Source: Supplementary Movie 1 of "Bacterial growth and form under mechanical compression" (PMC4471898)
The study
The authors press living Escherichia coli in a microfluidic device and examine growth, division, protein and DNA synthesis and cell wall growth under sustained force. Air pressure in an upper chamber pushes a flexible PDMS membrane down onto cells in the culture chamber below; micropillars on the coverglass set how far it can descend.

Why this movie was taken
It shows live cells in the device around the time pressure is applied. Single grey-scale panel, apparently phase contrast, with no fluorescent marker. The large round objects with bright halos are the micropillars (diameter 6 µm, hexagonal pattern, typical height 0.8–0.9 µm); the small dark rods are E. coli. The coverglass was coated with poly-ethylenimine so that some cells adhere; LB medium, 37 °C. The strain is not stated for this movie. The printed clock (apparently h:min:s) runs from -00:00:42 to 00:03:06 over 115 frames, about 2 s per frame; zero is presumably the start of compression, but this is not stated. No scale bar; pillar diameter gives a rough scale.

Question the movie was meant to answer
How do the position, movement and appearance of the cells compare before and after the membrane is pressed down?

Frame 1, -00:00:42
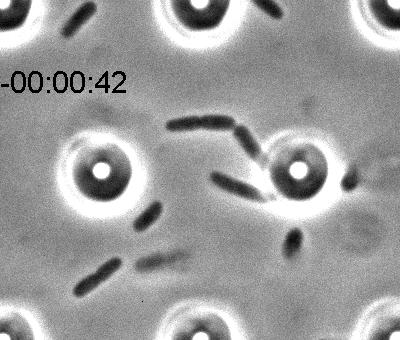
These Escherichia coli are fast-growing rods whose shape comes from a balance: turgor pressure pushes outward on the inner membrane, and the stiff but elastic peptidoglycan wall, together with the outer membrane, bears the load. As they grow, they insert new wall along their sides, elongate, then build a septum at mid-cell. The experiment will add an outside load by lowering a PDMS roof until the pillars stop it at 0.8–0.9 µm, probably slightly less than the width of a well-fed cell, so the roof should pin and perhaps flatten the rods.

At 42 s before the clock's zero, the cells appear unconfined. Several lie flat along the coverglass, evenly dark and sharp from pole to pole, probably held along their length by the poly-ethylenimine. Others are tilted in depth: one rod is blurred along its length, the short cell below the right-hand pillar is sharp at only one end, and two rods fade toward that pillar, although its halo may hide their tips. These are probably attached near one pole, with the rest free in the medium, so the roof must still leave headroom. The long rod near the centre has a mid-cell constriction, suggesting division under way. A single frame cannot show whether the tilted cells are moving.

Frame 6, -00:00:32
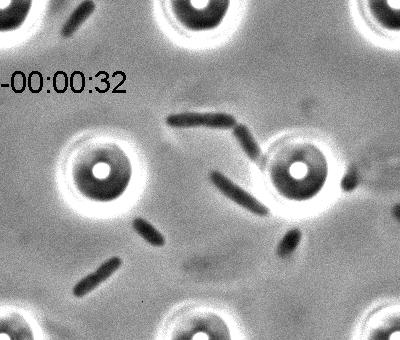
The cells are still unconfined, and their movement now separates firmly held from loosely held ones. The short rod below the left pillar pivots about one pole, its free end swinging through roughly a right angle with a brief reversal, so a small adhesive contact probably tethers it. The rod beside the right pillar also swings about its far pole and ends sharp along its length, so its apparent lengthening is mainly a change in tilt or escape from the halo; ten seconds allows almost no growth.

Thermal motion, weak flow or flagellar activity could drive these swings, and 2 s sampling cannot distinguish them. The dividing-looking rod at lower left barely moves, consistent with adhesion along its length.

The blurred rod drifts away and fades out of focus, while the upper-right cell leaves view, so I was wrong to suggest that the blurred rod was tethered. This freedom in depth shows that the roof is not yet pinning the cells.

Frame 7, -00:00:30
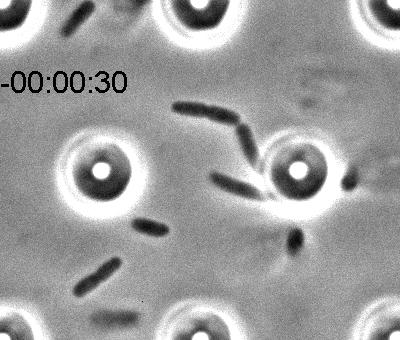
The adhered cells are still pivoting on their tethers, with no sign that the roof has pinned them. The long rod near the centre swings its free half and goes from almost straight to gently kinked at its constriction. An intact peptidoglycan wall resists such bending, so the rod is probably two daughters joined by a partly built septum acting as a hinge; a slightly bent cell rolling about its axis could look similar. The rod touching its other pole turns while keeping that contact, so the two may be recent siblings still linked.

The rod beside the right pillar and the short rod below the left one each rotate about one pole, their free ends shifting the same way as the long rod's. This hints at weak shared flow, but one interval cannot exclude chance. An out-of-focus cell also arrives near the lower-left rod, so unattached bacteria can still pass above the glass. The lower-left dividing rod stays fixed.

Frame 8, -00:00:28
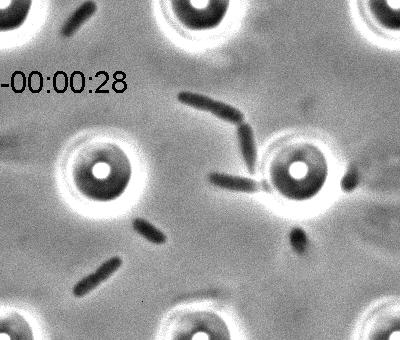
The tethered cells are still moving freely, and the new directions weaken my suggestion of shared flow. The rod beside the right pillar swings its near-pillar pole one way, while the short rod below the left pillar swings its free pole the opposite way, each turning about its far or pillar-side end. Uniform flow would push both alike, so independent thermal jostling of loose adhesive contacts, flagellar activity, or uneven local flow now seems more likely.

The long constricted rod and its companion both turn about ten degrees in the same sense without separating, and their meeting point shifts slightly. This fits siblings still joined at their poles, although two touching cells could do the same. The long rod's halves turn together with no added kink, giving no further support for a flexible septum.

The blurred cell near the lower-left rod has gone within 2 s, whereas that dividing rod stays put. The roof therefore still leaves room to move.

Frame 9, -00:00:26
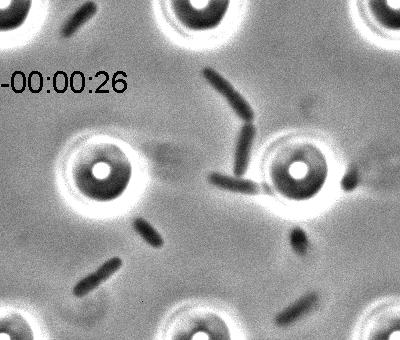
The long constricted rod and its companion are now moving as one body, which strengthens the case that they are siblings still joined at their poles. Both turn about 25 degrees in the same sense, while the bend between them hardly changes. Their motion fits rotation about a point on the companion, so an adhesive patch there probably anchors the pair. Two cells that merely touched would be less likely to keep their angle through such a swing. The long rod also keeps its slight bend, so the septal hinge I proposed earlier gains no support.

The short rod below the left pillar turns again about its pillar-side pole, while the rod beside the right pillar shifts only slightly and the lower-left dividing rod stays fixed. A new rod appears at lower right, one end softer in focus, and blurred cells pass elsewhere. Swimming or flow could have brought them in, but either way the roof still leaves headroom.

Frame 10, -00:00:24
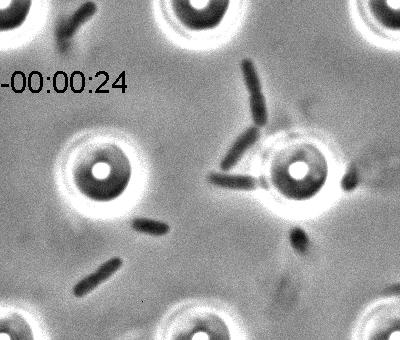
The joined pair keeps turning as one body on its tether. The long constricted rod and its companion each rotate nearly 30 degrees in the same sense, and the angle between them hardly changes. As the joint swings one way, the companion's other pole swings the opposite way, so the adhesive patch is probably near the companion's middle. That pole slides along the rod beside the pillar and now shows a small gap, so the two are probably not bonded.

The long rod's constriction is clearer and its bend has almost straightened. This could reflect a flexible septum, but a bent cell rolling about its axis would look similar.

The short rod below the left pillar swings nearly 40 degrees in the opposite sense, again favouring independent motion over uniform flow. The rod that arrived at lower right has gone within 2 s, so it was not firmly attached, and a blurred cell now reaches the upper-left rod. The lower-left rod stays fixed. The roof still leaves headroom.

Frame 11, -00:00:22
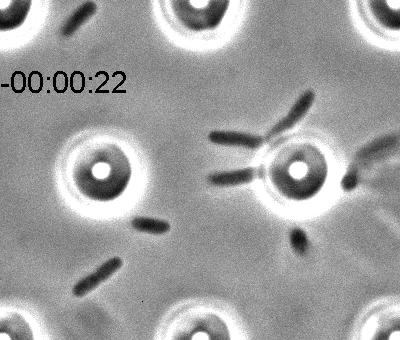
The joined pair makes its largest turn yet, supporting the view that the two siblings move as one tethered body. The constricted rod and its companion each rotate about 60 degrees in the same sense, while the angle at their joint stays near 130 degrees. The joint therefore acts more like a stiff link than a loose hinge. I placed the anchor near the companion's middle, but this turn puts it closer to the joint.

Thermal jostling would rarely turn a body about 12 µm long this far in 2 s, so flagellar rotation or local flow probably contributes. The short rod below the left pillar barely moves, arguing against strong uniform flow.

The companion's outer pole is now well clear of the rod beside the pillar, confirming that they are not bonded. A blurred cell has left the upper-left rod, and another appears beyond the right pillar, so the roof still leaves headroom.

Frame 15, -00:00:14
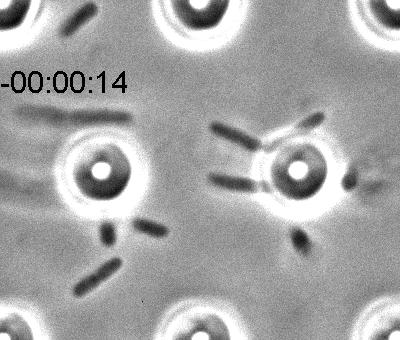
The joined pair stays tethered but now appears to be stopped by the pillar. The companion and the constricted rod each turn by about 15 to 20 degrees in the same sense, much of it in the first 2 s, and then creep, keeping their joint near 130 degrees. The companion's poles shift in opposite directions, so its adhesive patch lies between them. The constricted rod now lies along the pillar, probably blocked by it; the halo hides its near half, so this is not narrowing.

The rod beside the pillar pivots about its outer pole, first toward the pair and then back past its starting angle. Such a reversal fits a loose polar contact better than steady flow.

Free bacteria still pass through: a rod crosses beyond the right pillar and is gone within 2 s, while a blurred, chain-like cell or pair enters above the left pillar. A short cell arrives near the fixed lower-left rod, perhaps foreshortened by tilt; whether it will stick is unknown. The roof still leaves headroom.

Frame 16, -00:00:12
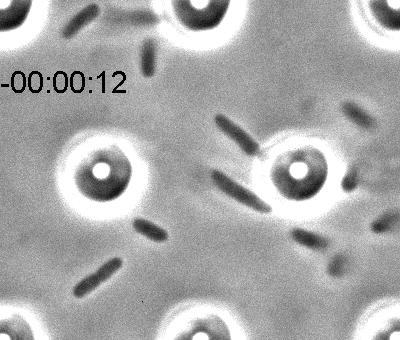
The tethered pair appears to have come apart. The companion turns about 20 degrees around its near-middle anchor, but the long constricted rod is no longer visible along the pillar. Its outer end had lain clear of the halo, so the halo alone cannot easily hide it. The link between the siblings probably broke, although the rod could have tilted out of focus. The blurred rod now beyond the pillar is too short to be the whole of it and may be unrelated.

The short cell below the right pillar swings about its near-pillar pole and tips flatter; its apparent lengthening is a change in tilt. It, the companion, the rod beside the pillar and the short rod below the left pillar now lie roughly parallel, all having turned toward the same axis. With several free cells exchanged within 2 s, this suggests a brief flow, perhaps fluid displaced by early roof movement, though no pinning is visible. The cell near the fixed lower-left rod did not stick.

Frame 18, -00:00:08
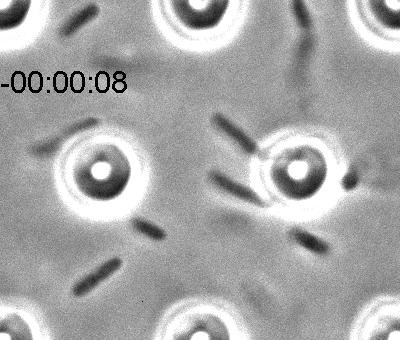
The firmly tethered cells now mostly hold still while loose bacteria keep streaming past, so the roof still does not confine them. The companion turns by no more than a degree or so and the rod beside the pillar by about six, and with the short rod below the left pillar they keep their shared orientation. Sustained flow could hold them this way, though the short cell below the right pillar swings back by about 6 degrees and then forward by about 14, showing a looser polar contact.

The fate of the long constricted rod stays open. At -10 s a short, dark body stands beside the companion's pillar-side pole, close to where the two had been joined, and it is gone 2 s later. It could be the lost sibling tilted steeply upward on a failing link, or simply a passing cell. Otherwise every loose cell is replaced within 2 s. Two chain-like bodies, each about 8 µm long, arrive: a bent pair near the left pillar and one above the right pillar that fades with depth. They are probably siblings still linked after division. The cell on the right pillar's far side looks almost end-on, so it probably stands steeply, which needs headroom. Several adhered cells soften and pale without widening, so this is probably focus drift, not flattening.

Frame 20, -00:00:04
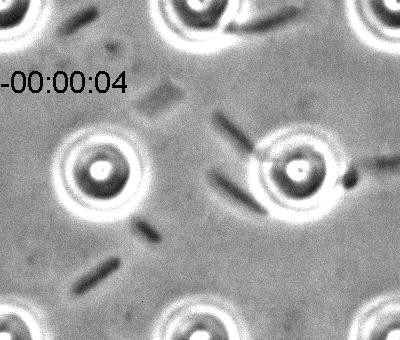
The weakest surface attachment now fails: the short cell below the right pillar turns slightly, then disappears within 2 s. Its polar contact had already allowed repeated swings, so the adhesive patch probably let go, under flow or the cell's own flagellar activity. Its loss shows that the roof was not clamping it.

The short rod below the left pillar turns by about 12 degrees and the lower of the two rods beside the right pillar by about 9, mostly in the first 2 s. The upper-left rod, which had hardly turned earlier, rotates about 6 degrees, and the upper rod beside the pillar about 3 or 4. All four turn in the same sense, which fits a weak shared flow, perhaps medium displaced by the approaching roof, although the short cell turned the opposite way before it left and the lower-left rod, held along its length, does not turn.

Both earlier chains are gone by -6 s; then a long, bent body reaches the upper pillar and another rod appears near the steep cell. Slightly softer cells and altered pillar rings suggest a focus shift, not flattening.

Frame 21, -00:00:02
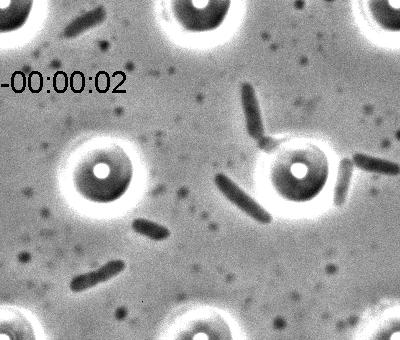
The roof now appears to have reached the cells, pressing them flat against the glass within 2 s. Nearly every remaining rod becomes sharp from pole to pole. The steep cell beyond the right pillar is replaced by a full-length rod lying beside it, probably the same cell pushed over, though its paleness may come from the pillar halo. The tilted rod next to it also comes into focus, and the blurred bodies above have gone, probably squeezed or carried out. Dark specks appear everywhere and were not there 2 s earlier, so they are perhaps roof texture or debris brought down with it.

The upper rod beside the pillar turns about 35 degrees and also shifts by nearly 3 µm, so it did not simply pivot on its old anchor: it was probably torn from its tether, or another cell has been pinned in its place. A short body now lies between its lower pole and the pillar. The short rod and the previously fixed lower-left rod turn 10 to 20 degrees in opposite senses. Roof contact or displaced fluid could do this. The lower-left rod, flat throughout, is only about 7% wider, so most of the apparent lengthening of the other rods is lost tilt and better focus.

Zero therefore does not mark first contact.

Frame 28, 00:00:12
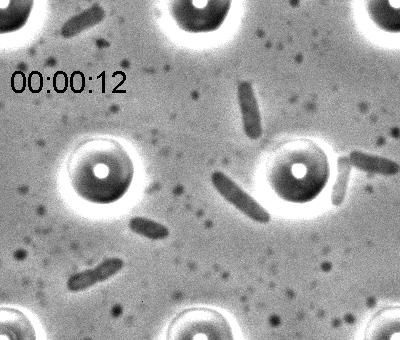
The roof now squeezes the cells progressively rather than in one blow. The rods go on widening and paling from first contact until about 10 s: roughly half the widening is reached by 2 s and about four-fifths by 6 s, when they settle at about a quarter wider than before contact. Since -2 s their lengths have grown by only about 5%. In phase contrast a cell's darkness depends on its thickness and density, so this suggests flattening: the turgid wall yields in height and bulges sideways. The specks grow darker over the same seconds while the cells grow paler, so defocus alone cannot explain the paling. Gradual draining of medium from under the roof, or a slow rise in chamber pressure, could set this pace; the movie does not show which.

The rods no longer swing and no free bacteria pass, so the cells are held in place. The exception is the short body between the upper rod and the pillar. It is still there at 2 s but gone by 4 s, leaving only a faint trace. It may have been squeezed out, lysed or hidden by the halo. The lower-left rod keeps its constriction, so flattening has not erased the division site.

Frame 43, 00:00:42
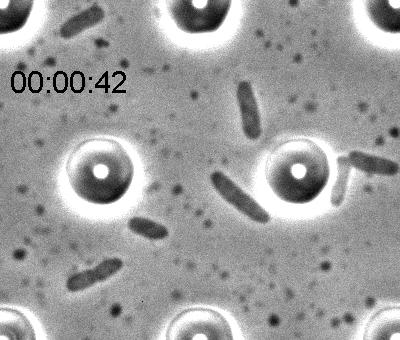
The pressed rods have settled into a stable state: no cell turns or slides over these 30 s, and their lengths and widths change by no more than a few per cent, which refocusing could explain. The slight shift shared by cells, specks and pillars is stage drift. The roof's load is probably now balanced by turgor and the stretched, elastic peptidoglycan wall, with the cells clamped between PDMS and glass. Free bacteria still do not appear.

The rods stay dark inside, so most have probably kept their cytoplasm rather than lysed, although this does not prove they are metabolically active. The rod on the right pillar's far side remains much paler than the cell touching it. It could have leaked cytoplasm, but it lies deep in the pillar halo. The lower-left rod still has its constriction. Even fast growth would add only about 2% in length, too little to judge here.

Around 26 s the pillar ring darkens while specks and cells soften, then all recover. The ring therefore depends on focus and cannot tell how firmly the roof sits on the pillars.

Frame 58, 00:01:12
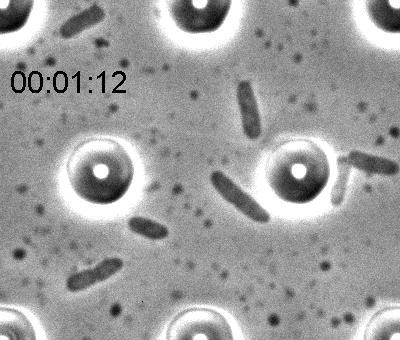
The pressed cells remain in the same mechanical state: over these 30 s no rod turns, slides or visibly widens, and no free bacterium enters. Even the short rod below the left pillar and the upper rod beside the right pillar, which swung on their tethers before contact, stay locked in place, so the clamp has outlasted thermal jostling and any flagellar activity.

The lack of further widening fits a mostly elastic wall response completed within seconds of loading, rather than slow yielding. However, if the roof rests on the pillars, they fix the gap and carry part of the load, which would itself prevent further flattening; my earlier balance of roof load against turgor and wall left this out.

The rods keep their dark interiors, giving no sign of new lysis, while the pale rod stays pale without progressive fading. The lower-left rod's constriction is unchanged, but 30 s is too short to show whether growth or septation has stopped.

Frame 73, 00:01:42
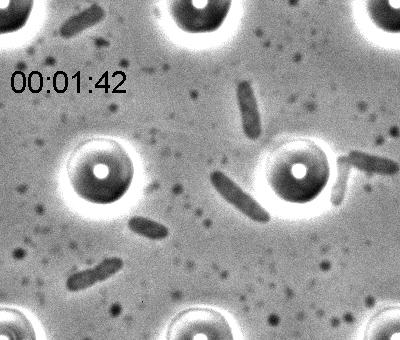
The clamped cells stay in the same mechanical state for another 30 s: no rod turns, slides, widens or lengthens measurably, and no free bacterium enters. The specks keep their places around the cells too, so the roof is probably not creeping sideways or still descending.

The rods beside the pillars keep their dark interiors. Because phase contrast reports dry mass, this means that their envelopes are probably still holding cytoplasm under the load; a breached cell would usually turn pale within seconds. The pale rod shows no further loss, so its paleness remains unexplained. The lower-left rod's constriction neither deepens nor relaxes.

This stillness does not mean that growth has stopped. Even doubling every 20 min, a rod would lengthen less than 2% here. The study reports that compressed cells keep growing and become pancake-shaped, but this requires new wall synthesis over a much longer time. This interval shows only sustained confinement after the rapid initial deformation.

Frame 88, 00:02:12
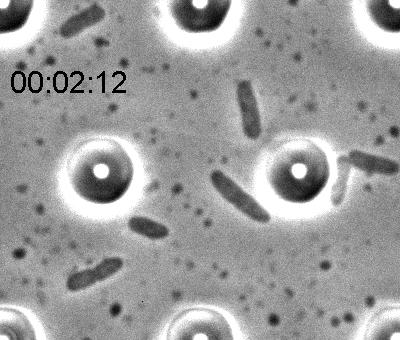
The clamped cells show no visible mechanical change over another 30 s. No rod turns, slides, widens or lengthens detectably in that time, and no free bacterium enters, so the roof still holds them without measurable creep. The rods clear of the halos keep their dark, cytoplasm-filled interiors, and the lower-left rod's constriction is unchanged. The pale rod varies no more than the image does from frame to frame, so any loss of its contents probably happened earlier and is not progressing visibly.

Growth becomes testable over the whole hold rather than in single intervals. A rod doubling every 20 min would have gained about 5% in length since 42 s. The five measurable rods have gained between 0.4% and 1.2%, about 0.8% on average, close to the measurement noise. Elongation has therefore not kept the pace expected of free cells in rich medium; it may be slowed by the load, by sudden loss of room, or because these cells were growing slowly already.

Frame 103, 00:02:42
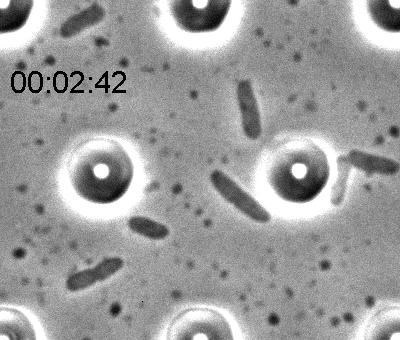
The clamped cells again show no visible mechanical change over the last 30 s. Every rod keeps its place, angle, width and outline, and no free bacterium enters, so the roof still holds the cells without measurable creep. The rods clear of the halos stay dark, which suggests that cytoplasm-filled envelopes are still withstanding the load after about two and a half minutes. The lower-left rod's constriction is unchanged, and the pale rod grows no paler.

The cells probably still receive oxygen, because PDMS is gas-permeable, and nutrients can diffuse through any medium left around them. Stillness therefore need not mean starvation, but this movie cannot test metabolism. A rod doubling every 20 min would lengthen by only about 1.8% in this interval, but by about 7% since 42 s. The measurable rods have gained about 1%, from 0.6% to 1.4%, and all five have changed in the same direction. That is small but fits slow elongation under load rather than a complete arrest.

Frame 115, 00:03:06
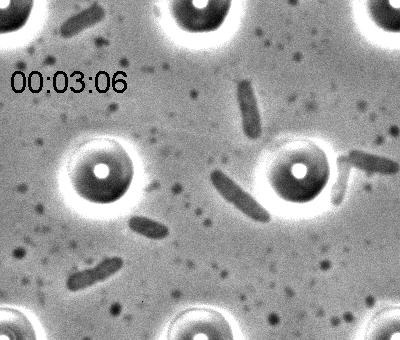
The clamped cells end the movie in the same held state: over these last 24 s no rod turns, slides, widens or lengthens detectably, and no free bacterium enters. The lower-left rod keeps its constriction, and the pale rod does not fade further. The rods clear of the halos stay dark, so their envelopes have probably kept most of their contents, although phase darkness reports dry mass and thickness, not pressure.

Across the movie, tethered cells swung and loose ones came and went until the roof reached them just before zero. The remaining rods were then laid flat, became paler and about a quarter wider within about ten seconds, and stayed locked in place for three minutes. That fits a fast, mostly elastic deformation of the wall, with the gap afterwards probably fixed by the pillars.

On top of this quick change there is a slow one. Between 42 s and 3:06 all five measurable rods lengthen by about 0.8 to 1.6% and widen by about 1 to 2.5%, where a 20-min doubling would have added nearly 9% to length alone. This looks like slow growth under load, though slow creep of the wall could add to it. Septation, survival and recovery after release need longer observation.

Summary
An E. coli rod keeps its shape because turgor pressure stretches a stiff, elastic peptidoglycan wall. Pressing adds an outside load, and the pillars limit how far the roof can squeeze. From -42 to -4 s the cells were unconfined. Rods adhering at a small patch swung about it, the lower-left rod adhering along its length stayed put, and loose bacteria came and went within 2 s. A joined, sibling-like pair turned as one body, by nearly 60° between -24 and -22 s, and had apparently separated by -12 s. The roof seems to have reached the cells by -2 s, laying tilted rods flat. From then until about 10 s the rods became progressively paler and wider, by about a quarter in all, as expected if their height fell and the elastic envelope bulged sideways. Swinging and sliding then stopped, probably because the pillars, the wall and turgor together held the gap. Only a slow gain of about 1% in length followed, up to 3:06.

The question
The movie answers the question clearly for position and movement, and partly for appearance. At -42, -24 and -8 s, attached cells change angle or tilt and free cells are exchanged. At 1:12 and 3:06 the remaining cells lie flat, in the same places and orientations. Pressed rods are paler and roughly 25 to 30% wider. The lower-left rod is the best evidence, because it already lay flat and was in good focus early on, so lost tilt cannot explain its widening of just under 30%, with only about 6% in length. Its width did not change when it went out of focus before contact. Cell height was not measured, and cell volume may also fall: in another compression device, slowed cytoplasmic motion led to the suggestion that pressing expels water (PMC6200837). Zero does not mark first contact, since the change begins by -2 s. Survival and recovery are not tested here, but Supplementary Movie 2 appears to show the same cells, still pressed, enlarging from 20 to 92 min.

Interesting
1. Rods lengthen by only about 1% between 42 s and 3:06, although a 20-min doubling would add nearly 9%. The spacing of specks on the surface stays constant, so magnification is not the cause, and slow growth continues in Supplementary Movie 2. Loading may slow elongation, or these cells may grow slowly anyway or put growth into width. I am fairly sure that elongation is slow, but unsure why. Measuring the same cells' length and width before, during and after pressing, alongside unpressed controls, would test this.

2. The rod on the right pillar's far side is pale beside a dark neighbour. It could have leaked cytoplasm at contact, but rod tips near the same pillar also faded at -42 s, so the halo is a strong alternative. In Supplementary Movie 2 what seems to be the same rod is still pale yet appears to lengthen, which also argues against lysis. My confidence in damage is low. Cytoplasmic GFP plus propidium iodide would distinguish these.

3. The lower-left rod's constriction looks more notched and bent after pressing, from -2 s on. A partly built septum may deform differently from the side wall. I am moderately sure of the shape change and unsure of its cause. FtsZ and membrane labels, followed through division and release, would test it.

